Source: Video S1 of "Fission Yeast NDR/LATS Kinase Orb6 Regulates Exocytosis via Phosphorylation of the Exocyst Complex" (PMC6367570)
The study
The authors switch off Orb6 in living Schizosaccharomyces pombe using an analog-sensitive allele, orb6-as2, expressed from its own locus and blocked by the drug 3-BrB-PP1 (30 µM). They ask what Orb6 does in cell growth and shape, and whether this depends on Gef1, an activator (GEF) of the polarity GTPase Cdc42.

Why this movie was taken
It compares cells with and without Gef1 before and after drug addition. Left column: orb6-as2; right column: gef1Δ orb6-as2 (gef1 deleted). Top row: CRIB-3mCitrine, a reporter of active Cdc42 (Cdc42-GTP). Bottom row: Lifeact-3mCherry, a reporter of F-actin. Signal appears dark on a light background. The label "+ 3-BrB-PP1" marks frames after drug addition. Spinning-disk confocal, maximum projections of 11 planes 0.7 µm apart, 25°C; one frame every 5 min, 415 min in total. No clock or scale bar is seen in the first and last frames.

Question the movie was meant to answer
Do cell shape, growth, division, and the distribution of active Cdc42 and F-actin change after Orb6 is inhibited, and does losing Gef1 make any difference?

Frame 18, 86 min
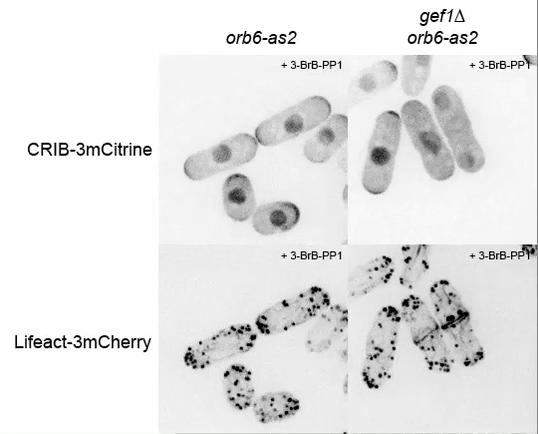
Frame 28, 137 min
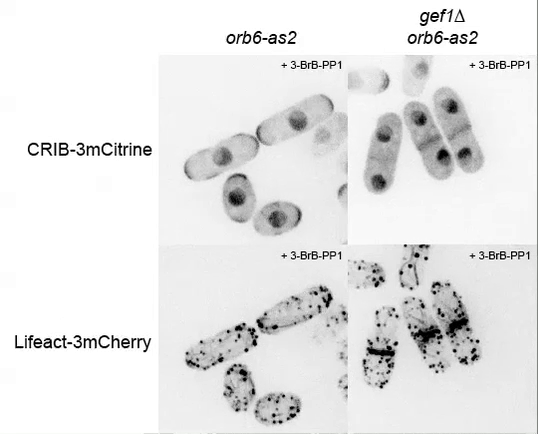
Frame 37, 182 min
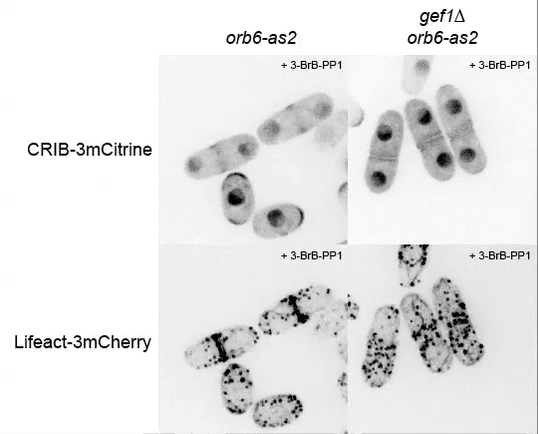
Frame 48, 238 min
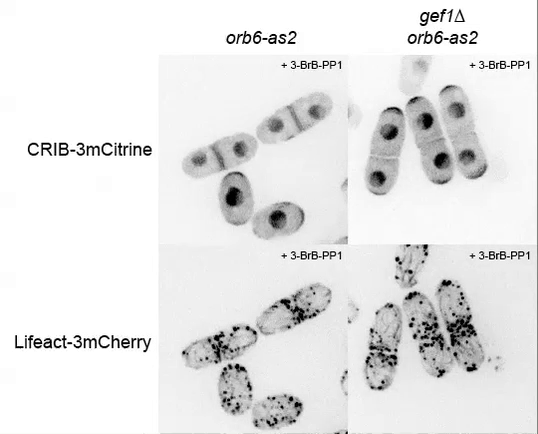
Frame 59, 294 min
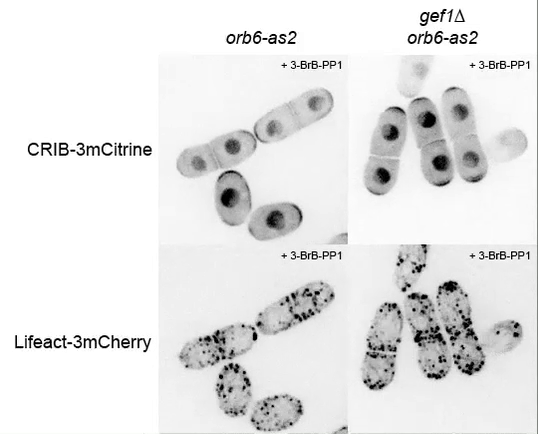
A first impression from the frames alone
Ectopic Cdc42 activation seems to favour the cell side nearest the nucleus. After Orb6 inhibition, the first distinct side patch of CRIB (about 147 to 182 min) lies on the flank directly beside the nucleus of one daughter. When it fades, a broad patch appears in the sister at 187 min, again between nucleus and flank. If Gef1 were released evenly, side patches should fall anywhere. The mid-cortex is where Gef1 normally acts in division and where tip-derived Pom1 is lowest, so Orb6 loss may expose a medial division-type landmark in interphase. This is a guess from two or three events, and a later flank patch at about 288 min is not clearly tied to the nucleus.

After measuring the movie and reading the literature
Cdc42 side patches: no proven nuclear preference
When the kinase Orb6 is blocked, active Cdc42 flickers in patches on the sides of fission yeast; in the two cells that could be measured the two named patches are level with the nucleus but on the flank farther from it, and 10 of 18 patch signals lie at nuclear level, which chance could give.

Two things are missing or adverse for the claim. The nearer-flank test came out against it, and the tests of cause (a displaced nucleus, or Gef1 and medial landmark markers) cannot be run on this movie.

Blocking Orb6 lets active Cdc42 appear on the sides of fission yeast. The first reader proposed that patches choose the flank nearest the nucleus, as if a division landmark were exposed.

The two patches behind the idea are real. In daughter B one glows on the lower flank, 2.8 times cytoplasm in frame 34; in sister A one forms on the right flank at frames 36-44. Each averages within 2.5 px of the nuclear centre along a cell about 53 px long, and both are edge peaks separate from the nucleus.

They are not on the nearer flank. The gap to the nuclear edge is 10.8 versus 3.4 px in A and 8.9 versus 5.2 px in B, the same in all 15 frames. Of ten nuclear-level signals, three are on the nearer flank, five on the farther and two tied. Because A's nucleus stays to one side, these are not ten independent trials.

Whether patches favour nuclear level at all is unresolved. Ten of 18 lie there against 46% by chance (P = 0.27), and one of the ten merges two off-nucleus patches. The cortex profile has no nuclear peak. Against my reading, weighting by size and duration gives 68% (P = 0.075), or 54% without crediting the merged signal, and a true bias of 65% would be detected only about a third of the time. The nucleus stays at the cell centre, so a nuclear cue and a mid-cell cue could not be separated in any case.

Other movies add little. The one drug-treated orb6-as2 cell in Video S4 shows no strong flank patch; sampled frames of two controls are clean; gef1-deleted cells here show none by eye.

The source paper reports the patches, in about all of 51 orb6-as2 cells and none of 82 without Gef1. Its examples include patches between nucleus and tip and some near nuclear level. Related work describes Gef1 as acting globally and, after latrunculin, patches drifting toward the centre.

My reading, for these two cells only: ordinary Gef1-dependent wandering patches, about 70%; a modest mid-cell bias, about 22%; attraction to the nucleus, about 5%.

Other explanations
1. Modest mid-cell bias of strong patches (division landmark, low Pom1, or drift from tips to centre): about 22%. For: area-weighted P = 0.075; in latrunculin-treated cells ectopic CRIB patches moved from tips toward the centre (PMC5106388). Against: count P = 0.27; the area excess shrinks to 54% when the merged blob is not credited. 
2. Attraction to the nucleus itself: about 5%. Against: both named patches on the farther flank, 3 of 10 nuclear-level blobs on the nearer. The nucleus hardly moves (axial sd 1.6-1.7 px, mean within 1.4 px of cell centre, frames 26-64), so tracking is untestable. 
3. Nuclear glare or projection: about 3% for the two named patches, which are separate edge peaks with a dip before the nucleus in most frames. It may contribute to weak nuclear-level blobs on A's nearer flank (three of the ten). Patches on the top or bottom surface are superimposed on the nucleus in projection and not counted.

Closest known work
Nearest, opened: PMC6367570 (source): same patches, same strain, drug and reporter, same Gef1 dependence. Left as new: only a position count in two cells, with a null result. 
PMC5106388 (opened, passages): latrunculin or active Sty1 gives ectopic CRIB patches; after latrunculin they move from tips toward the centre; nuclear CRIB unrelated to Cdc42. Different trigger. 
PMC6080602 (opened, passages): Gef1 as cytosolic 'global' activator countered at sides by Rga4; mobile Gef1 patches on sides after TBZ. No nuclear relation in passages read. 
PMC13143207 (opened, passages): heat or loss of Orb6 gives ectopic Cdc42 activation; no nuclear relation in passages read. 
PMC4425460 (abstract only): Mid1 as nucleus-derived cue for the division ring. 
Das et al. 2009: only as cited.

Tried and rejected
The first kymograph (loose mask, 6 px band) gave a false medial stripe from nuclear signal; replaced by half-maximum outline, 5 px band and nuclear mask. Convex-hull nuclear offsets could be biased by the dim part of the nucleus, so edge-to-flank gaps were used. Blobs are treated as independent although some may be one drifting patch, and the detector merged two patches in A at frames 58-64 into one false nuclear-level blob. Automatic kymographs of gef1delta and the two dividing orb6-as2 cells failed (gef1_2 and gef1_3 followed the same object; nuclei and septa leaked in), so N is two cells and the gef1delta control is by eye (no clear flank patch) plus Fig S1D. My earlier 85% and 'not real' were too strong given the low power and are lowered.

